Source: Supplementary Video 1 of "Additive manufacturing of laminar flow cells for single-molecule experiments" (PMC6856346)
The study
The authors 3D-print transparent flow cells, glue them to glass coverslips, and test whether they suit single-molecule work with optical tweezers and light microscopy. No cells are filmed; the parts are purified DNA and plastic beads.

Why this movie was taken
It is a test of the single-channel flow cell. A DNA molecule made by PCR from lambda phage DNA is coupled by its biotin end to a streptavidin-coated coverslip, and by its digoxigenin end to a polystyrene bead (about 0.9 µm across) coated with anti-digoxigenin antibody. An infrared (1064 nm) optical trap that can be steered is used to move the bead. The view is a single grey-scale bright-field transmission panel, with no fluorescence; the round object is the bead. The DNA is unlabelled and not expected to be visible, and the trap is not marked. The camera scale was 112 nm per pixel, but the movie appears enlarged, so its scale is unsure. No clock, scale bar or frame interval is given.

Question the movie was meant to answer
How does the bead behave over time as the trap is used to move it around?

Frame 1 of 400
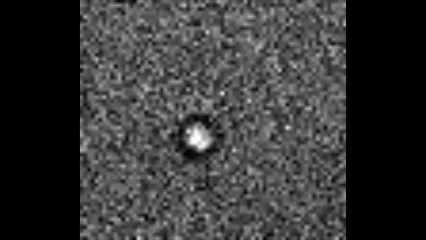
The system is a single-molecule tether: one double-stranded DNA molecule should link the coverslip, through biotin held by streptavidin, to a polystyrene bead, through digoxigenin held by antibody. The DNA works as a soft entropic spring. Thermal motion keeps it coiled, so it resists weakly at first, then stiffens steeply as its end-to-end distance nears its contour length. A bead held only by this tether jiggles in a small region around its anchor. The optical trap adds a second spring, because light refracted by the bead pulls it toward the laser focus. Steering the trap therefore tests whether the bead follows freely, or is held back once the DNA is taut, when the tether force can rival the trap's pull.

At the start, one isolated bead sits in the field, its bright centre and dark surround coming from refraction of the transmitted light. Its compact, roughly round profile fits a single sphere rather than an obvious cluster, and no second bead is evident nearby. A single frame cannot show whether the bead is trapped, tethered by one or several DNA molecules, or stuck to the glass. Its range of movement, and any limit or return point, will be the evidence to look for.

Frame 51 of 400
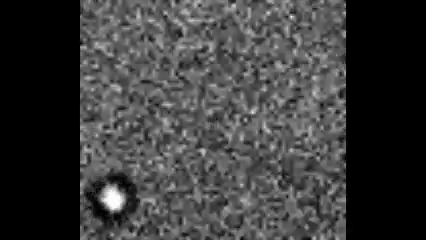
The steered trap probably carries the bead across the glass until something holds it back near the end. The bead sits almost still for about 12 frames, jittering by only about 0.05 of its bright-centre width per frame, as expected in a firm trap. It then travels about 4.5 widths in one direction along a slightly curved path. This rules out a bead stuck to the coverslip. Unbiased Brownian motion would wander and double back, and steady flow would not leave the bead parked at first.

The bead moves about a quarter of a width per frame early on, then ever more slowly, and over the last five frames it almost stands still. A DNA molecule nearing full extension would cause such a stall, because its steeply rising tension pulls the bead back from the trap centre. An operator stopping the trap would look the same, so this is only a candidate tether limit. What the bead does next should help decide.

The bead's image gains contrast as it stalls, which may mean that the competing forces shift its height relative to focus.

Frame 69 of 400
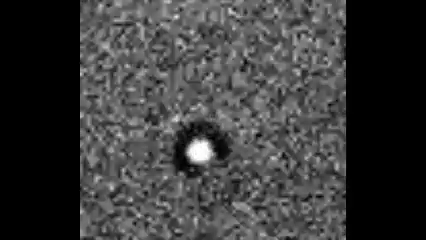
The bead has probably fallen out of the trap and is being drawn back by the stretched DNA. It stays at its stalled position until about frame 53, then abruptly leaves, moving up to 0.6 of its bright-centre width in a frame where it had been nearly motionless. It returns more than four widths toward the middle of the field, roughly along the line it came out on.

A taut tether pulls hardest at first, so a quick start from a standstill fits release. The later course is less clean: the bead nearly pauses around frames 56 to 58, advances again in uneven steps, and slows only near the end. Its step-to-step jitter is about two to three times that on the outward haul, as expected once thermal kicks are no longer damped by the trap. Those kicks could roughen an elastic return. Fast, uneven steering back would look somewhat similar, but would not obviously make the bead jitter more.

The bead's dark surround broadens soon after it leaves, and its centre ends larger and more saturated than during the haul. Its height has therefore probably changed with the loss of the trap. The stall now looks more like a tether limit, though one event cannot show it.

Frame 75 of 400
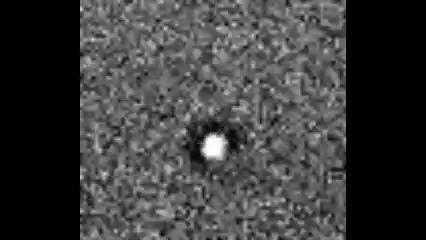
The bead now jitters in a small region, as a particle held only by slack DNA would. It takes small steps in changing directions, then two clearer ones, and ends about 0.6 of its bright-centre width from where it began. Single-frame steps reach about 0.3 widths, compared with about 0.05 when the bead was parked at the start.

A bead this small in water has almost no inertia, so it does not coast, and its position follows thermal kicks and whatever force acts at that moment. Slack DNA pulls too weakly to hold it still, but keeps it within reach of its anchor. The two late steps in one direction are well within the size of this jitter and do not require the trap.

The bead's centre stays large and saturated, unlike its appearance during the outward haul, which fits a bead at another height with the trap no longer setting it. The anchor probably lies somewhere near here, but its position is not yet fixed.

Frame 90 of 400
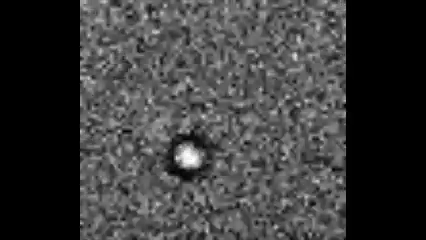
The trap has probably caught the bead again. The bead first keeps jittering within less than its bright-centre width, as on slack DNA. Between frames 85 and 86 it then jumps about two widths outward, far more than any thermal step before it. Slack DNA pulls inward, if at all, and cannot throw a bead away from its anchor. An outward snap therefore needs the trap, which draws in a bead that comes within its reach.

The faint second spot just before the jump lies close to the landing point, so it is more likely the same bead recorded at two positions than a second bead. The landing point is well short of the earlier stall, so the DNA should still be slack there.

Over the next four frames the bead moves back by about 1.2 widths along a smooth line, most simply because the operator steers the trap inward with the bead in it. Its centre becomes smaller and less saturated, as it was on the first haul, which suggests that the trap has returned it to its former height.

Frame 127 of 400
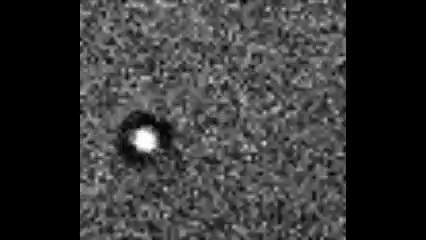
The trap hauls the bead outward a second time until the DNA probably stops it, and the bead falls out again. After finishing its inward move, the bead pauses and jitters very little. It is then drawn in an almost straight line for nearly four widths of its bright centre, at a fairly steady 0.2 widths per frame. Such a straight, quiet run is the mark of a held bead, not of Brownian motion on slack DNA.

Around frames 120 to 123 its steps shrink to about 0.1 width and less, and it almost stands still. It then reverses along nearly the same line. Its steps rise to about 0.7 widths per frame, several times the outward pace, and it covers almost two widths in four frames. Slow loading, a stall and a fast return are what a tether pulled taut would give once its tension exceeds the trap's pull.

The bead's centre turns larger and saturated within a frame or two of the reversal, as it did after the first stall. This supports loss of the trap's hold better than quick steering. A second stall in a new direction suggests a tether limit, though two points cannot yet locate the anchor.

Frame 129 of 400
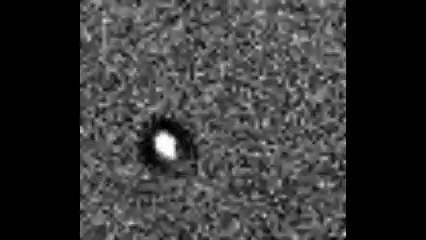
The bead is still recoiling, but already more slowly, as the DNA shortens and its tension drops. In two steps it moves about 0.9 of its bright-centre width toward the middle of the field, the second step about two-thirds of the first and both shorter than those just before. A bead in water moves at a speed set by the force on it, so a falling speed reports a weakening pull.

Two steps alone could be steering or thermal motion, but together with the stall and the fast start they make one decaying return. The bead's centre remains bright and saturated, as after the first release.

The rigid polystyrene sphere cannot stretch, yet its bright centre looks elongated. Blur during movement could contribute, as could uneven optics. It is not evidence of DNA stretching.

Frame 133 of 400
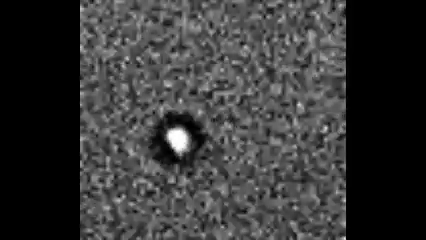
The elastic return is nearly spent, and thermal motion now shows through it. The bead shifts slightly, takes one step of about a third of its bright-centre width, then two small ones turned away from that line. It gains about 0.6 widths in all over four frames, having covered nearly two in the first four frames after it left the stall.

DNA that is well short of full extension pulls only weakly, so random kicks from the water can stall, speed up or turn the bead from one frame to the next. An uneven approach therefore does not argue against relaxation. A steered trap is not excluded, but a held bead had moved far more smoothly than this on the way out.

The bead's centre stays saturated, with an outline that changes even when it barely moves, so motion blur is not the main cause of its elongation.

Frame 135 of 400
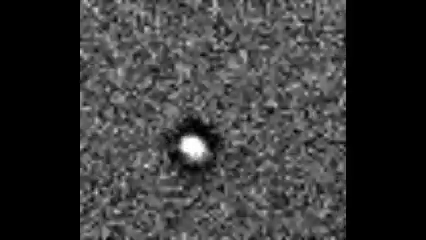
The bead is probably free on slack DNA, drifting in the last of its return while thermal kicks dominate. It creeps about 0.2 of its bright-centre width, then takes one step of about half a width toward the middle of the field.

Elastic relaxation alone would not lengthen a step after a pause, but Brownian motion can, and a single step of this size is within what a free bead shows. Steering is also possible, though the bead has none of the quiet, even motion it had while hauled outward. The DNA is probably too weakly stretched to pull noticeably.

The centre remains large and saturated, as in the other stretches without a trap. Its long axis tilts closer to the path, so motion blur may contribute this time.

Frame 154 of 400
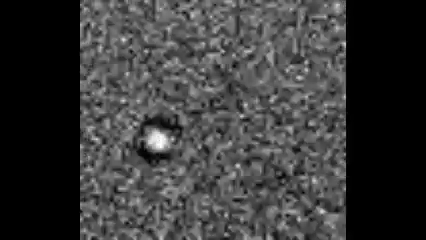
The bead hovers freely on slack DNA for about 18 frames and is then snapped up by the trap. While hovering it takes steps of up to about a third of its bright-centre width in changing directions, yet ends only about 0.1 widths from where it was at frame 135. This is how a bead behaves when its tether confines it without holding it still. Other work uses this kind of confined motion to read tether length (PMC6187709).

Between frames 153 and 154 the bead then jumps about 1.6 widths outward in a single frame. Slack DNA cannot push it outward, and no thermal step in the hovering period comes near this size, so capture by the trap is the likeliest cause. It resembles the earlier jump just before frame 90.

The bead's centre loses its saturation over the last few frames before the jump, perhaps because the bead drifts in height or begins to feel the approaching trap.

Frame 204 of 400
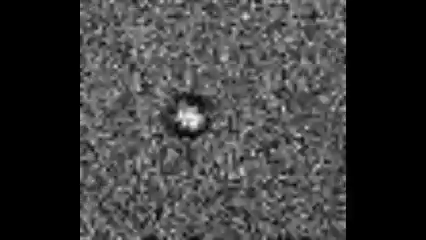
The trap makes a third full cycle: it holds the bead, hauls it to a stall and loses it. The caught bead first sits almost motionless, then moves inward slightly and is drawn outward by about 3.4 widths of its bright centre in a new direction. The pace falls toward the end, and from about frame 188 to 193 the bead creeps by only about 0.1 width per frame, as stiffening DNA would make it do.

It then breaks away, with steps of about 0.8, 0.6 and 0.3 widths in successive frames, and keeps moving toward the middle. Its fastest step comes first, as expected of a stretched tether let go. The later return bends and briefly quickens, which free recoil alone would not do. Its jitter has at least doubled, so thermal kicks may explain this.

The bead is smeared and faint in the first frame of the break, from motion during the exposure, and patchy again near the end. Three stalls in different directions, each followed by a fast return, are hard to put down to the operator easing off each time.

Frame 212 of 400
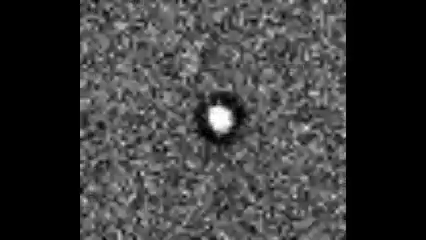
The bead is finishing its return on slackening DNA, with thermal motion bending its path. It advances about 1.3 widths of its bright centre over eight frames, swinging to one side, crossing back and pausing briefly on the way. Single-frame steps are up to about a third of a width, as in the earlier stretches when the bead seemed free, and far more irregular than on any outward haul.

Weak tension toward the anchor would give the net drift, while kicks from the water give the swings. A hand-guided trap could trace a similar path, but a held bead has moved much more smoothly elsewhere in the movie.

The bead's centre becomes large and saturated by the end and stays so, as it did after the two earlier escapes. This suggests that the bead has again settled at the height it takes up without the trap.

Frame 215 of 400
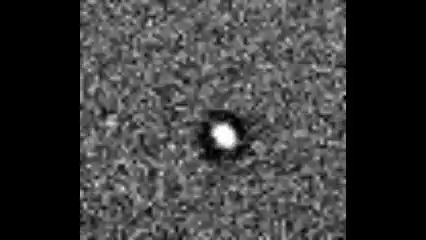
The bead is most simply jittering on slack DNA. It scarcely moves in the first frame, then takes two steps of about 0.3 and 0.4 of its bright-centre width in nearly the same direction, for a net move of about 0.8 widths.

Steps this size are ordinary for this bead when it is free, and two aligned ones can arise by chance, so a moving trap is not needed. The direction differs from the earlier return path, which fits random kicks in a region where the tether pulls weakly every way. The brief pause marks neither an anchor nor a tether limit.

The bead's centre stays saturated, as in other free stretches. It tapers and tilts before the bead moves appreciably, so motion blur cannot be the whole explanation.

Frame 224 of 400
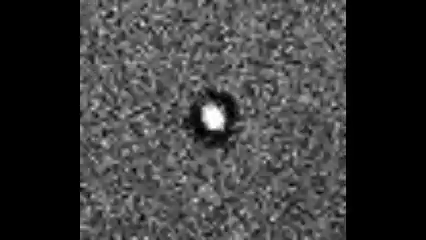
The bead is still wandering on slack DNA near what is probably its anchor region. It hovers for about five frames within about a quarter of its bright-centre width, then drifts back over the next four by about 0.9 widths, with the longest step, nearly half a width, coming last.

After the move before it, this completes a small out-and-back excursion, as expected of a tethered bead that is free to diffuse but always stays within reach. Recoil of taut DNA should be fastest at first and fits poorly. The turn lies far inside the distances at which the bead stalled earlier, so it is not a tether limit. Gentle steering could draw the same loop, but the steps are as irregular as in the other free stretches.

The bead's centre remains saturated and keeps a similar tilt while hovering and moving, which favours uneven optics over motion blur.

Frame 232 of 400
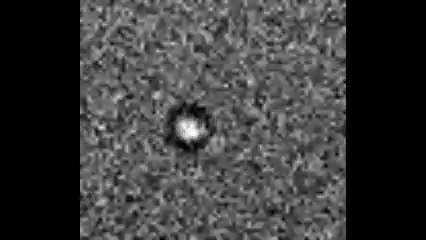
The trap has probably recaptured the bead and is bringing it inward. The bead first jitters by about 0.3 of its bright-centre width, then jumps about 2.1 widths outward in the single frame from 226 to 227. Only an outside force could move it outward so far and so fast, because DNA pulls toward the anchor, and its thermal steps have been several times smaller.

It then comes back about 1.2 widths along a nearly straight line in shrinking steps, until it barely moves. That decay looks like relaxation of a spring, but the bead turned only about two widths from where it had been hovering, less than half as far out as its stalls, so the DNA should be slack here. Its motion is also smooth and finishes almost still, as for a bead in a trap that the operator slows and stops.

The bead's centre changes at once from large and saturated to smaller and dimmer, and stays so. The same change came with the jump before frame 90, which makes recapture the better reading than a lost hold.

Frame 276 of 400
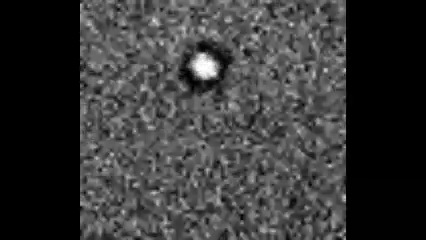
The trap hauls the bead out a fourth time, and the DNA probably pulls it free again. The bead sits nearly still until about frame 238, then travels about 4.6 widths of its bright centre in almost one direction. Its pace falls from about a quarter of a width per frame to about a tenth as it nears the far point, as expected when tension rises and holds it back.

At frame 273 it breaks away with a step of about 1.1 widths in a single frame, followed by steps of about 0.5 and 0.2 to 0.3. It has come back well over two widths by frame 276. A very fast start followed by slowing is what stretched DNA pulling a bead through water should give.

The four far points now fit one circle to within about 2%, with a radius of about five and a half widths, and the bead has hovered inside it between hauls. An operator easing off at arbitrary places would have no reason to trace such an arc. A tether of fixed length on one anchor explains it directly. The bead's centre dims at the far point, perhaps because taut DNA draws it toward the glass.

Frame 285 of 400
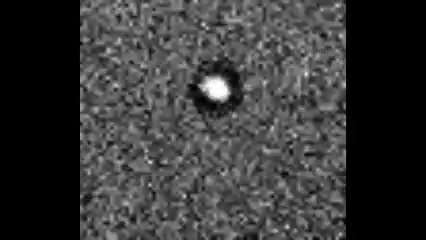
The bead is drifting through the slow end of its recoil, as the DNA loses tension. It advances about 1.1 widths of its bright centre toward the middle of the field over nine frames, against more than two widths in the four frames after it broke away. It slows almost to a stop near frames 280 and 281, then takes a quicker step of about a third of a width and small irregular ones.

A fast return followed by this slowing is how stretched DNA relaxes through water. The later quickening does not need the trap, because the bead's jitter is now about twice that on the outward haul, and a thermal step of this size is ordinary.

The bead's centre dims around frame 278 to 280, then becomes bright inside a broader dark surround. Because the dimming does not coincide with the quickest step, a change in height is likelier than motion blur. The bead has not yet come to rest around one point.

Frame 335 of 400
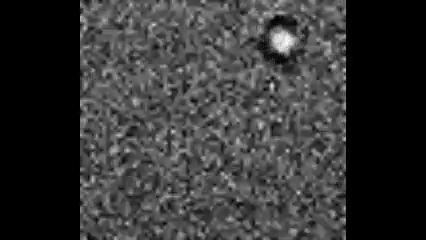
The trap catches the bead again and starts a fifth haul. The bead first jitters on slack DNA, shifting less than half its bright-centre width at a time. It then jumps about 1.6 widths to one side in the single frame from 295 to 296, as in the three earlier captures.

From there it moves smoothly inward for several frames, nearly rests until about 305, and is drawn about five widths along a fairly straight path toward the far side of the field. The motion is quiet and even, and the bead's centre is less saturated, as in each earlier stretch under the trap. Recoil cannot explain the run, because DNA pulls toward the anchor and could not carry an inertialess bead away from it.

The bead ends about five widths from the centre of the circle suggested by its four earlier stalls, and slows somewhat over the last frames. It is therefore close to the expected tether limit but has not yet stalled, so this direction is a useful test of that limit.

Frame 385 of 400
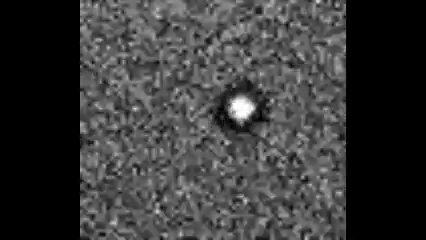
The bead is drawn to the end of its tether, holds there, then falls out of the trap and recoils. Its outward steps shrink to about a tenth of its bright-centre width by frame 350. It then slips back by about half a width and sits almost still for some ten frames, with its image dimmed. Trap and DNA probably balance here.

At frame 362 it breaks away, with steps of about half a width per frame where it had barely moved. It returns nearly two widths in four frames and another two over the next twenty, first nearly straight and then wandering. A tether pulls hardest when taut and weakens as it shortens, so this is the pattern expected. Its jitter also rises again.

The bead leaves from a point within about 5% of the distance predicted by the circle through its four earlier stalls, although it briefly reached about 10% beyond the usual limit. Five stalls spread over nearly half a turn around one centre are strong evidence for one anchor and one fixed tether length. They do not show whether one or several DNA molecules form the tether. The brief overshoot could reflect a bead drawn lower or a harder pull by the trap.

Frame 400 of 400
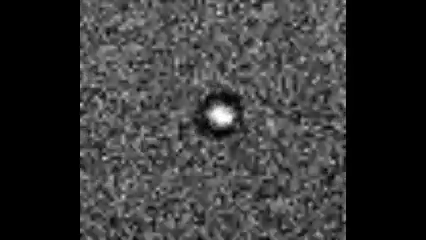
The trap probably catches the bead a fifth time, but may hold it only briefly. The bead first wanders on slack DNA until frame 392, then jumps about 1.9 widths of its bright centre outward in the single frame from 392 to 393. DNA cannot push it outward, so the trap is the likely cause, as in the four earlier jumps.

It then comes almost straight back for nearly three widths in seven frames, ending about one width from the centre of the circle marked by its stalls. Its steps are uneven and the longest comes in the middle. It turned at about two-thirds of the tether limit, where the DNA should pull only weakly, so recoil is a poor explanation. Quick steering inward fits better, although the rough motion may mean that the bead has already slipped out.

The bead's centre fades in the last frames before the jump and is smeared in the middle of the return, so height change and motion blur both contribute. Overall, the bead can be led anywhere within a fixed reach. At its edge it stalls, escapes and springs back, as a bead on an anchored DNA tether should.

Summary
A DNA tether and an optical trap compete for the bead. The trap pulls the bead toward the laser focus, the DNA pulls back strongly only when nearly taut, and water damps every move. One bead stays mobile throughout and repeats the same cycle. The trap hauls it outward smoothly. It stalls near a fixed distance, falls out, returns fastest soon after release, and jitters on slack DNA until the trap snaps it up again. Escapes come just after frames 53, 123, 193, 272 (already leaving by then) and 361, each in a different direction. Recaptures are single-frame outward jumps of about 1.6 to 2.1 bright-centre widths at frames 86, 154, 227, 296 and 393. While held, the bead moves quietly. When free, its frame-to-frame jitter is about twice as large or more, and its centre is usually brighter and more saturated. After the last jump it comes back toward the middle by frame 400, by steering or after slipping free.

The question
The bead follows the steered trap freely until the tether runs out, and then the DNA wins. The five points from which it escapes lie on one circle to within about 2%, with a radius of about five and a half bright-centre widths. They span nearly half a turn, and the free bead hovers well inside. This is the behaviour expected of a bead tied to one anchor by a tether of fixed length, and an operator turning at will would hardly produce it. The returns speed up from a standstill and slow as the bead nears the anchor, as recoil should, with thermal jitter roughening them. The trap and DNA are not visible, so the moments of capture and loss are inferred from the motion. The circle also cannot show whether one or several DNA molecules hold the bead.

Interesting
First, the tether's reach can be read from the circle. If the visible grain is that of the 112 nm camera pixels, the radius is about 3.7 µm. At about 0.34 nm per base pair (4,056 bp make 1,379 nm in PMC4734302), that suggests DNA of very roughly 10,000 base pairs, allowing for the bead's own size. Confidence is high in the circle and moderate in the scale. Comparison with the PCR product's length would test it, and cutting the DNA with a nuclease should abolish the limit.

Second, the bead briefly reaches about 10% beyond the usual limit near frame 350, slips back and holds for some ten frames before escaping. A lower bead height or a harder pull by the trap could explain this. Confidence is low. Recording trap position, laser power and calibrated height would show which.

Third, the bead's image usually changes with its state: less saturated in the trap, more so when free, and dimmer at several of the far points. The trap and taut DNA probably set different heights. Confidence is moderate, because processing of the video also affects contrast, and some free stretches are only slightly brighter. Bead images at known heights, from raw video, would test it. The free stretches could also be fitted as tethered particle motion, whose amplitude reports tether length in other work (PMC6187709), if the frame interval were known.

